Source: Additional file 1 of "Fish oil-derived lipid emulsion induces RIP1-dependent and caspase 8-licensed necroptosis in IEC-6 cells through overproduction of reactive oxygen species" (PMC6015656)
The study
The authors expose cultured IEC-6 cells, a rat intestinal epithelial cell line, to lipid emulsions of the kind given intravenously during parenteral nutrition (made from soybean oil, olive oil or fish oil), and ask how the fish oil-derived emulsion (FOLE) affects the cells.

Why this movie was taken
It is the live-imaging part of the basic description of how IEC-6 cells respond to FOLE. Confluent cells in a 6-well plate were given 0.5% FOLE and moved at once to an inverted microscope with a stage incubator (37 °C, 5% CO2). It is a single greyscale transmitted-light view; no fluorescent marker or dye is described, so only cell shape and texture can be read. One image was taken every 1 h; the 24 frames run from 0 to about 23 h on the printed clock (hours:minutes:seconds). No scale bar is visible in the frames, and there is no untreated panel alongside.

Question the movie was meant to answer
Does the appearance of the cells change over the day after FOLE is added, and if so, when and in what way?

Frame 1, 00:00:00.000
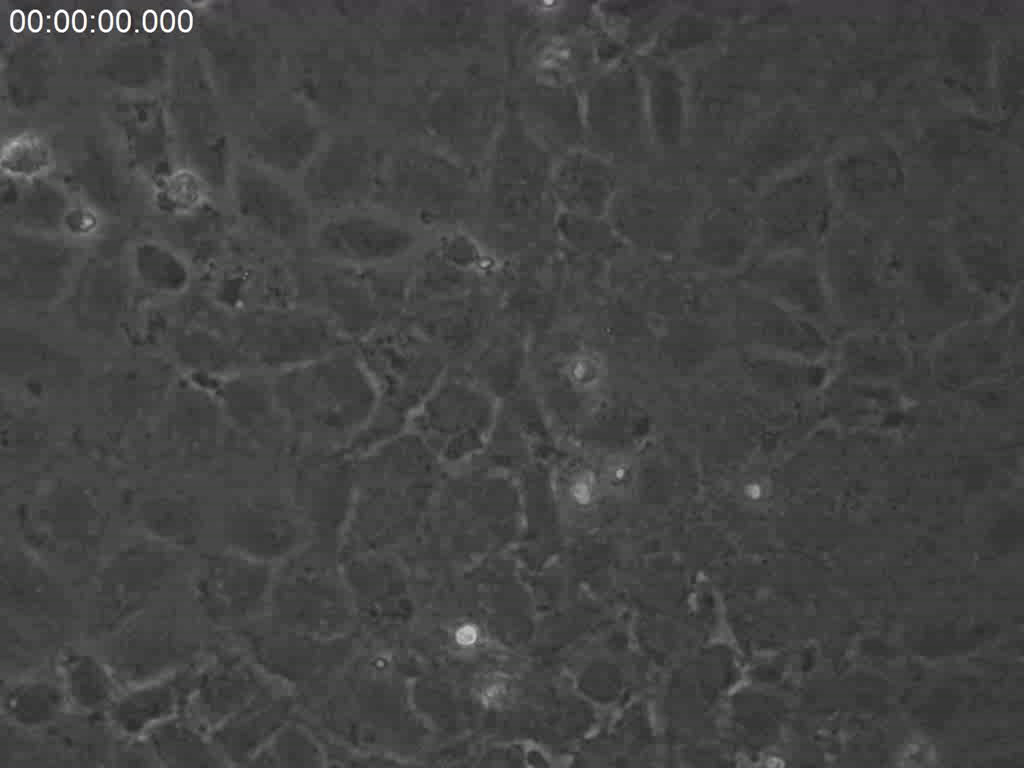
IEC-6 cells, a non-transformed line derived from rat small-intestinal crypts, are sitting here as a confluent, quiet sheet at the moment they meet the fish oil emulsion. In culture they spread flat and hold on to the substrate and to each other, and this sheet does the same: broad, thin polygonal cells with little internal contrast abut one another, traced by brighter lines where neighbours meet and cell edges are thicker or slightly parted.

The emulsion delivers triglyceride droplets in a phospholipid coat, rich in the omega-3 fatty acids EPA and DHA. From other work, cells can release and take up such fatty acids, then burn them, build them into membranes or store them in lipid droplets; an excess of polyunsaturated fat can also feed peroxidation and stress. The experiment asks which balance shows in cell form: droplets filling the cytoplasm, retraction, rounding and loss, or little change.

So soon after addition, this is effectively the baseline. A few compact, refractile bodies lie on or among the flat cells; they could be mitotic, dying or detached cells, and one frame cannot decide. Small dark granules and narrow gaps are also already present, so neither can be blamed on the emulsion. Its turbidity may mute fine detail.

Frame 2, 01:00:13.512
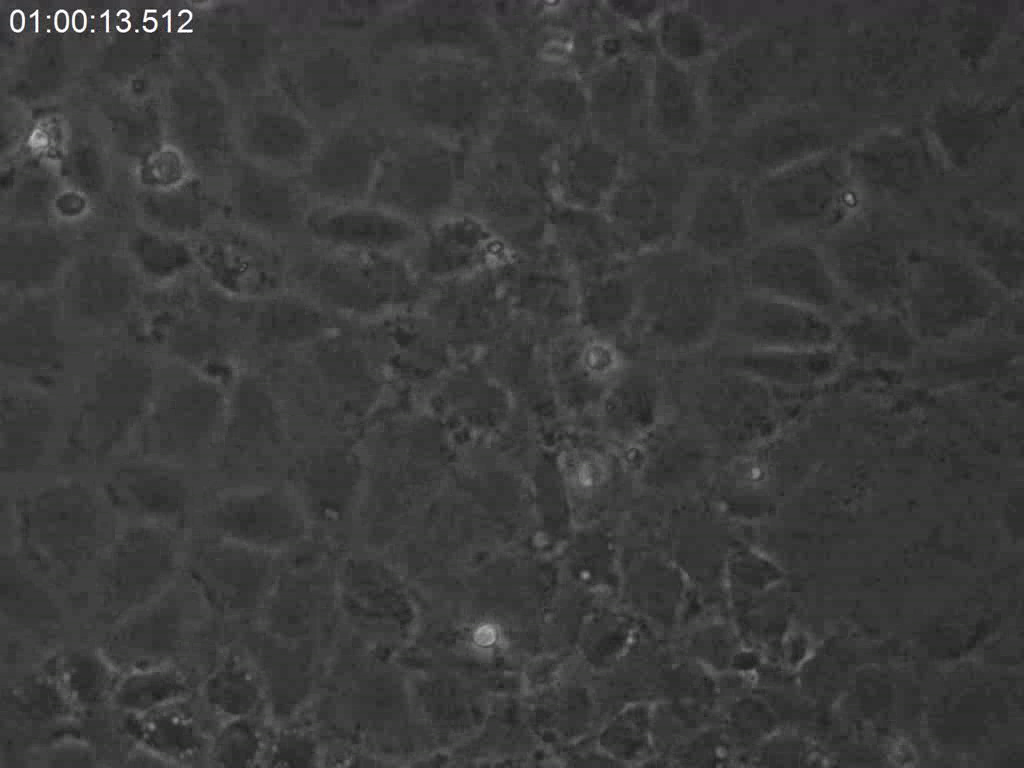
The sheet takes its first hour of fish oil emulsion without retracting or detaching. Flat polygonal cells still abut across the field, so there is no sign of the rapid lysis a strongly membrane-damaging dose would cause. The cells are not static: outlines have shifted modestly, and the thick bright seams between central cells have thinned or broken up. Neighbours may have spread back over narrow gaps after the medium change and handling, although rounded bodies have also changed their rims and centres, so a focus shift could explain part of this.

Several cells at the lower left edge now show small bright and dark granules. These could be early lipid droplets or endocytic vesicles, or emulsion particles stuck to the surface; since granules were present at the start, uptake remains a guess. Most compact refractile bodies persist, including the brightest, which has neither flattened nor visibly divided. That fits a dead or loosely attached cell somewhat better than a brief mitosis, but does not settle it.

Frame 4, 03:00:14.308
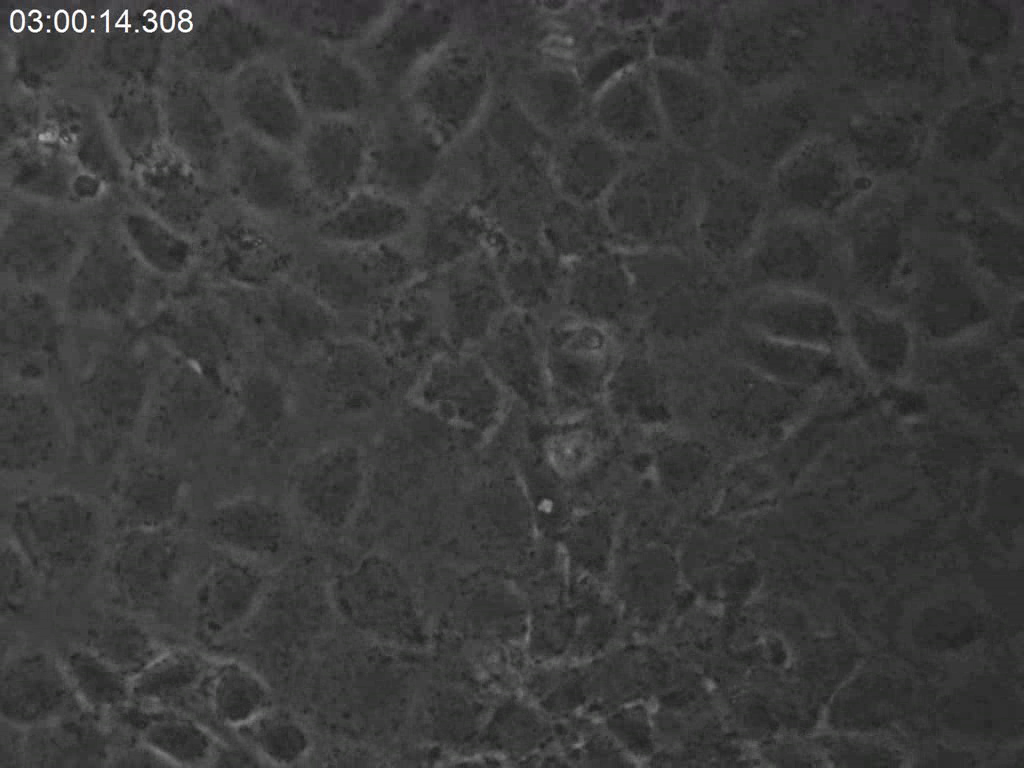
The sheet stays attached and neighbours still shift against one another, but many IEC-6 cells now look more granular. Fine dark specks pepper cells in the upper and left parts of the sheet at 3 h, more widely than at 1 h, in the pattern expected if cells are taking up emulsion-derived fatty acids and storing them as triglyceride droplets. The evidence is weak: the first frames record less fine detail and focus has sharpened since, so specks already present could simply have become visible. Without a lipid stain, endocytic vesicles or surface-bound emulsion also remain possible.

The bright granules in the lower-left cells did not persist, so they were not the start of steady accumulation. Those cells now look more compact with brighter margins, suggesting thicker edges or slight local retraction.

The brightest rounded body stayed round through 2 h and is gone by 3 h, leaving a faint granular patch nearby; it may have detached, broken up or respread. The rounded cell at upper left has become a coarse granular patch, perhaps fragmenting. Both bodies predate any clear response, so their fate cannot be pinned on the emulsion.

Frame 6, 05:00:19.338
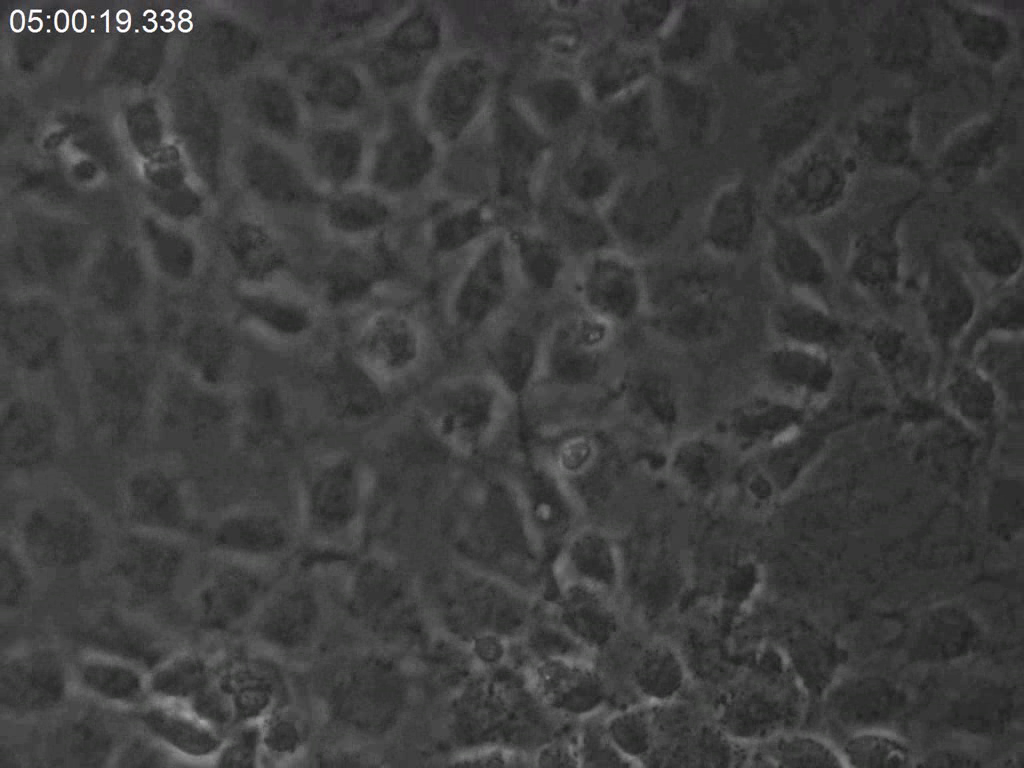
Many IEC-6 cells are now drawing in, the first widespread shape change since the emulsion went on. Tightening begins in patches at 4 h. By 5 h, cells across the upper, central and right parts of the sheet are smaller, darker and ringed by bright halos, meaning thicker bodies, and several on the right are angular with tapering processes. Focus is softer and would widen halos, but would not make new outlines or processes.

Actomyosin tension is probably outpacing adhesion to substrate and neighbours, perhaps under oxidative or fatty acid stress; without untreated cells, the emulsion is not proven to be the cause. The strips between bodies could be thin lamellae or bare substrate. Large flat areas persist at left and lower right, so the response is patchy.

A cell left of centre, spread at 3 h, rounds up inside a broad halo by 5 h. The refractile ball near the centre is different: a bright rounded body has occupied that spot since the start, so it may be an old dead or loosely attached cell rather than a new casualty. Fine dark specks are most numerous at 4 h and fade at 5 h as focus softens, so they neither establish nor exclude droplet storage.

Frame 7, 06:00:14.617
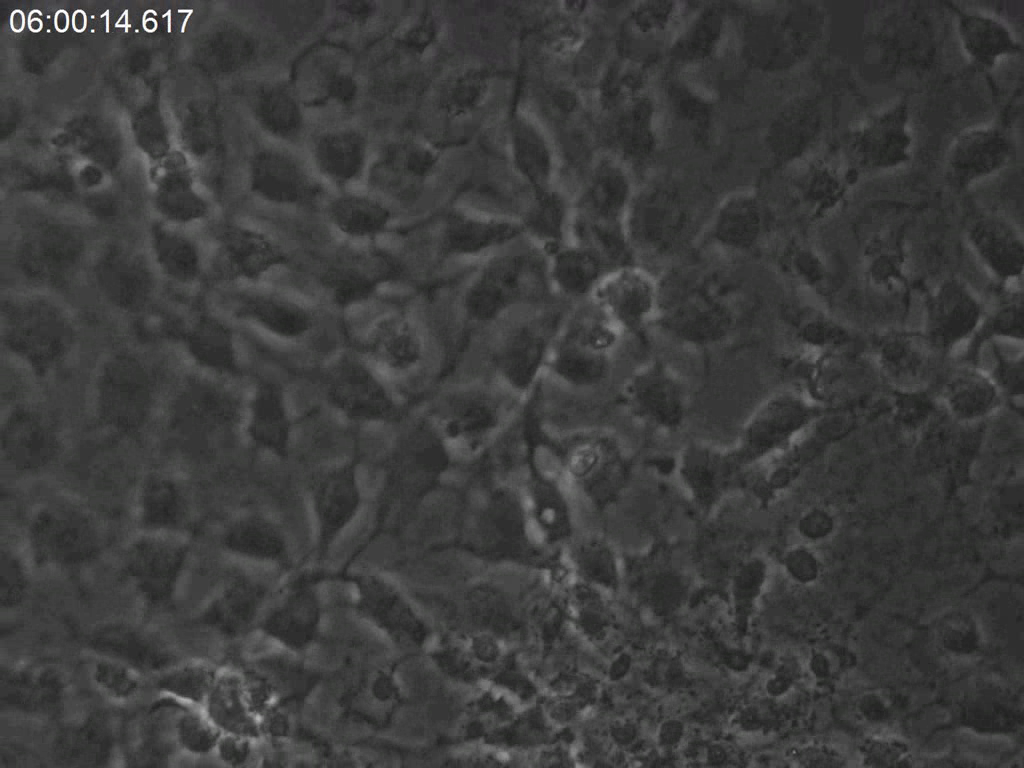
Some IEC-6 cells have probably moved from retraction to death, most clearly along the lower centre and right of the sheet. At 5 h that region held granular cells with haloed margins. Now many of those outlines are gone, leaving small dark compact bodies among scattered specks. This pattern fits cells that have lost membrane integrity and collapsed around shrunken nuclei, with debris left behind. Apoptotic fragmentation is also possible, and without a viability dye the two cannot be separated. Peroxidation of the polyunsaturated fatty acids could be damaging the membranes, but that is a guess.

A second form of injury appears at the same time. Near the top and at right, a few cells are now edged by thin, round, pale outlines with the dense cell body pushed to one side, as expected when water enters and lifts the membrane off its cortex.

In the centre and upper left, most cells are still intact and keep pulling in, some into spindles with long tapering processes. The far left stays flatter, so damage is uneven. The old central refractile ball persists beside a cell that is becoming rounded.

I earlier counted the lower right as persisting flat cells; its few clear outlines now make ghosts or bare substrate equally plausible.

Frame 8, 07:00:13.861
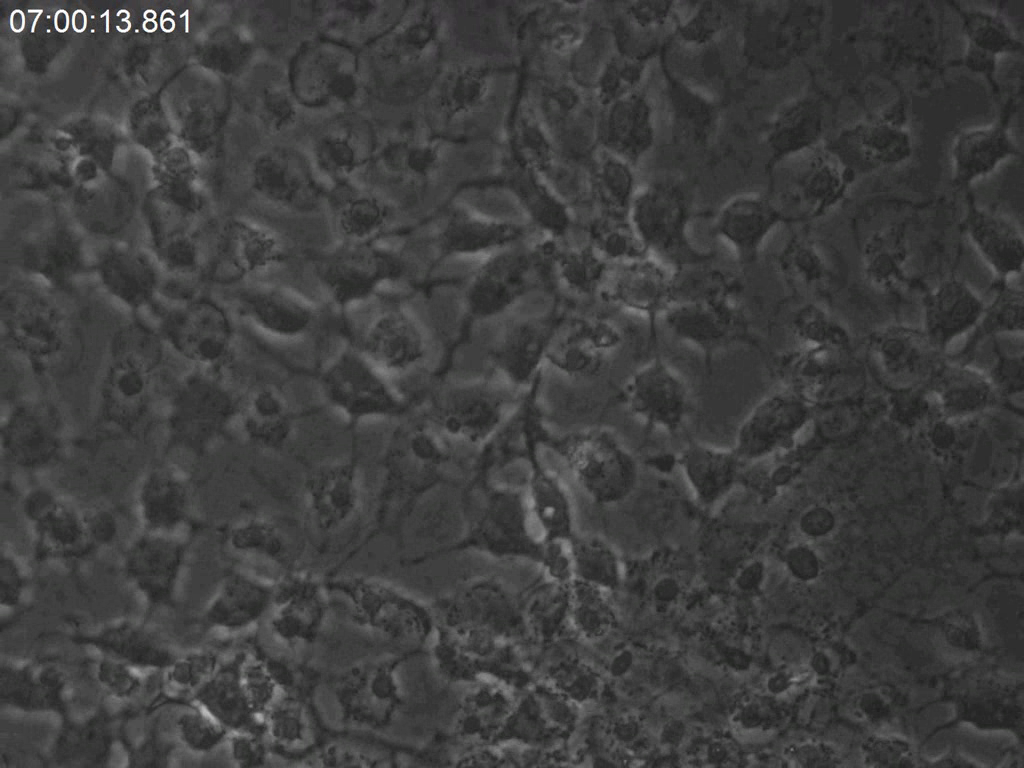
Death now appears to be spreading through the IEC-6 sheet, including the left side that was still flat and smooth at 6 h. Several cells there have lost their even, dark bodies within the hour, leaving small, round, dense bodies, probably condensed nuclei, each in a ragged patch of granules. This is the collapse first seen at lower right, where two such bodies have hardly moved or changed, as expected of inert remains. The earlier unevenness therefore looks more like a difference in timing than resistance.

Ballooning is spreading too. Across the top and right, more cells keep a thin, rounded outline around an off-centre nucleus, and the outlines begun at 6 h are more complete. Swollen, detached membranes lean toward lytic death, though late apoptosis can look similar. Sharper focus exaggerates the granules but would not explain the lost cell bodies.

Other cells remain intact but contracted, joined by thin strands, probably retraction fibres, across smooth gaps. The cell touching the old central refractile ball is now a broad, granular rounded body, with bright fragments of the ball at its edge, so the cell appears to have swollen while the ball broke up or flattened.

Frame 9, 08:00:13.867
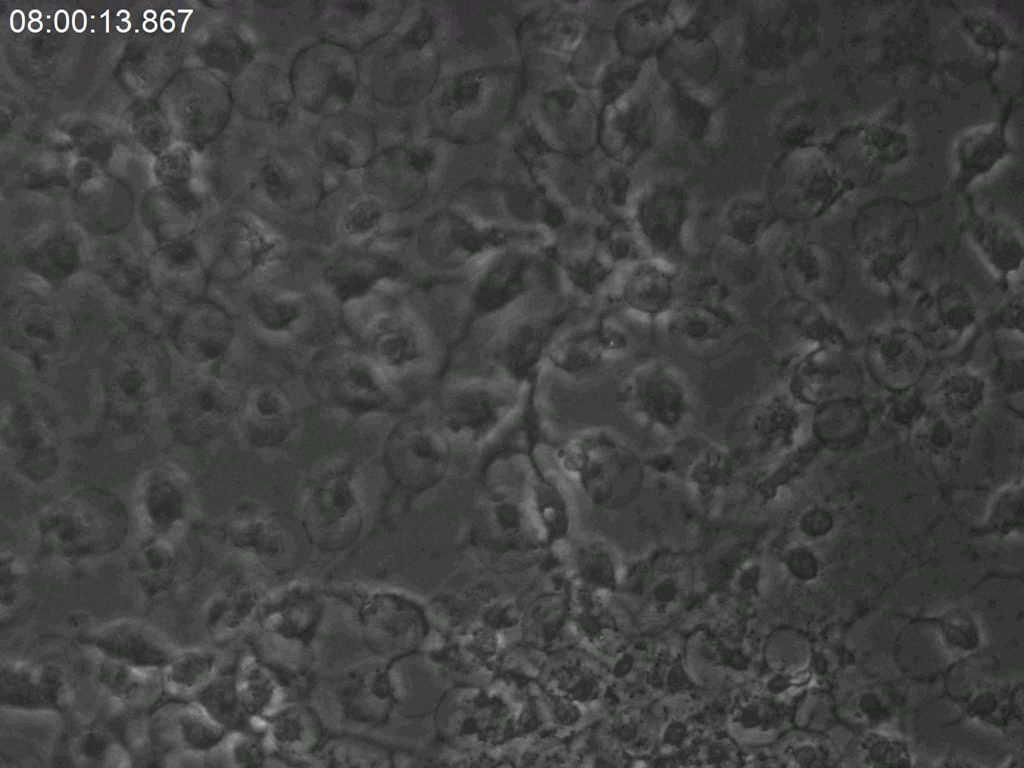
Swelling has become the main visible form of injury in the IEC-6 sheet. Within the hour, thin-rimmed, pale round balloons have appeared or enlarged on many cells in the upper, left and right parts, often with a dense nucleus and granular cytoplasm pushed to one side. Several cells that were angular and contracted at 7 h, including some near the centre, now sit within or beside such balloons, and some of their tapering processes are gone. Neighbours now shift against one another several-fold less per hour than in the first hours, so motility is failing as the membranes swell.

The pale interiors suggest water entering as ion control fails and the membrane lifts off its actin cortex. This strengthens the case for lytic death, perhaps driven by lipid peroxidation: in other cell lines ferroptosis brings rounding and a single swelling bleb before the membrane fails (PMC8167089). Apoptotic cells can also balloon late, when they become secondarily necrotic.

Some balloons also arise at lower right, so I wrote off that region too fully: some membranes there could still inflate. The two dense bodies nearby remain almost unchanged, while a few dark, elongated central cells still hold their form.

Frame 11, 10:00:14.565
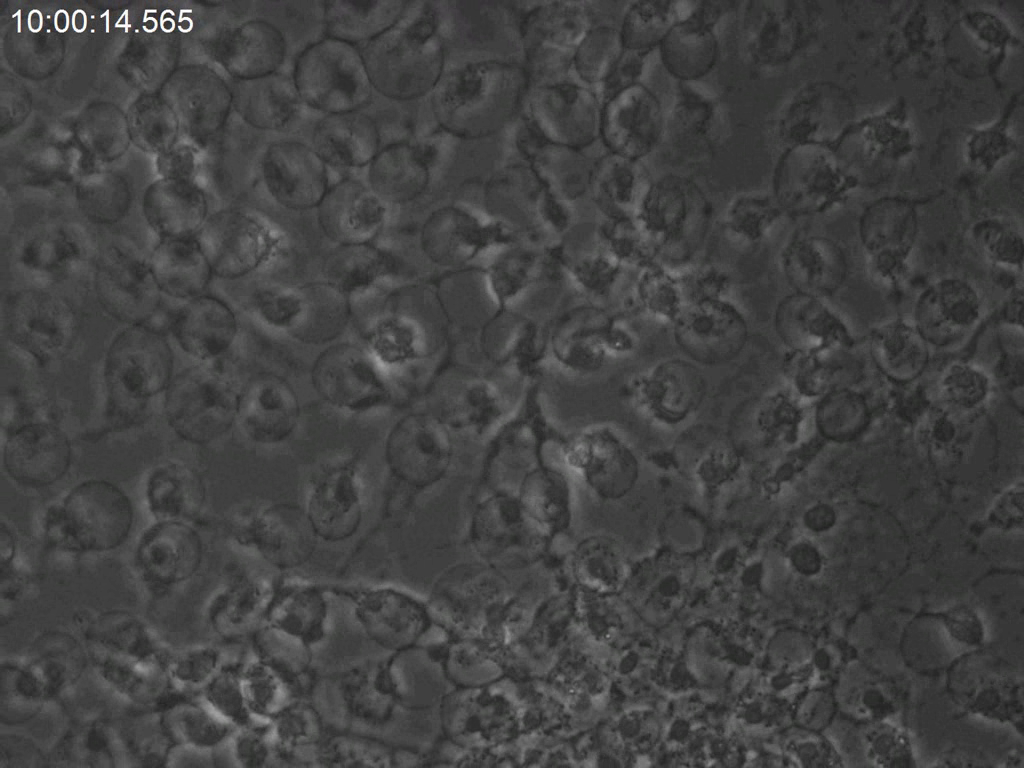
Ballooning has now overtaken nearly all of the IEC-6 cells that were still holding their shape. The dark, elongated central cells become smaller and more granular by 9 h, and by 10 h pale, thin-walled blisters sit against or around them. A compact haloed cell right of centre holds out through 9 h, then shows a dense crescent inside a balloon at 10 h. On the left, round outlines are much more numerous, though sharper focus there reveals some that were already present.

Many older balloons keep their place and roughly their size, so the swollen membranes seem to plateau rather than burst at once. Persistent blisters fit failed volume control and lytic death better than the small blebs of early apoptosis, which in other cells retract within minutes, but hourly images cannot follow that cycle. At least one rounded central cell does lose its outline, leaving granules.

A broad, faint outline now lies beside the two dense bodies at lower right, so calling them inert remains may have been premature.

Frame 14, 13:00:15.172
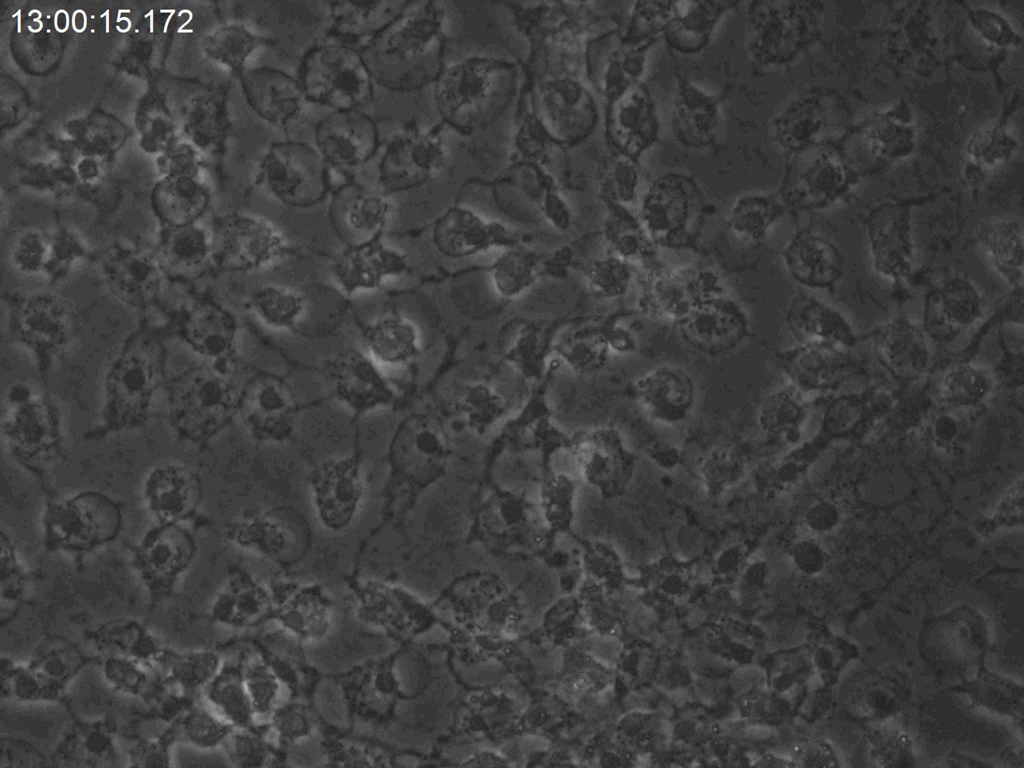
The IEC-6 cells have almost stopped moving, and what remains looks like dead or dying cells held in place. By 11 h, a taut bright margin linking contracted cells at lower left-centre disappears and those cells turn coarsely granular. That suggests one of the last intact groups lost tension and volume control.

By 12 h many balloon rims are faint or missing, especially on the left, exposing compact nuclei in spreads of dark granules. Some membranes have probably ruptured or deflated, but the focus also dropped toward the substrate, hiding tall blisters and sharpening granules, so the abruptness is unreliable. Other balloons at the top and centre persist, so there is no uniform burst. Near the lower right edge, a dense crescent beside a balloon merges with it into one rounded body.

From 12 to 13 h positions barely change, as expected without working actomyosin. The dark granules could be lipid droplets, damaged organelles or debris; their clarity is not new evidence of fat storage. One remnant at lower left, however, is turning into a bright, coarsely granular clump that its neighbours do not match. The outline beside the two dense lower-right bodies has faded while they persist, so inert remains again seems likely.

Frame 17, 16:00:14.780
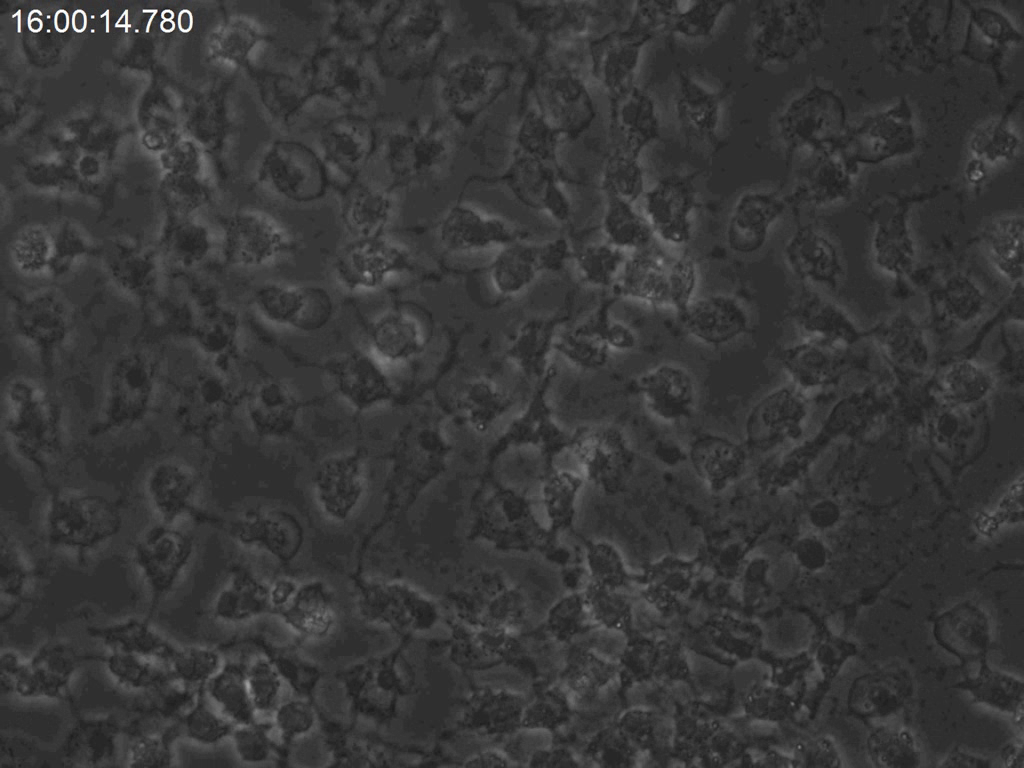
The dead or dying IEC-6 cells are now mostly deflating. Between 13 and 16 h, several large balloons across the top and centre lose their taut, round rims and become smaller, uneven granular bodies. A cell at lower left changes from a pale balloon beside a dense cell body to a more uniformly granular oval, and a clear blister near the bottom fades away. Leaking or torn membranes would let the swelling fluid out without the cell detaching, and most remains hold their place. The change is gradual, unlike the rapid ballooning at 7–10 h. The left side is blurred by 16 h, so lost rims there count for less.

Some cells on the right do the reverse: loose granular patches at 13 h gain smooth, haloed outlines by 15–16 h. They could be swelling late or lifting off the substrate, though refocusing could also reveal an existing membrane. These changes need not mean living cells.

A minority of remnants, at left, lower left and left of centre, become bright, coarsely granular clumps while neighbours stay dark. Their contents or coating are turning strongly refractile, perhaps as lipid droplets pool in the dead cell or as emulsion and debris stick to it; nothing here separates these. The two dense lower-right bodies remain almost unchanged.

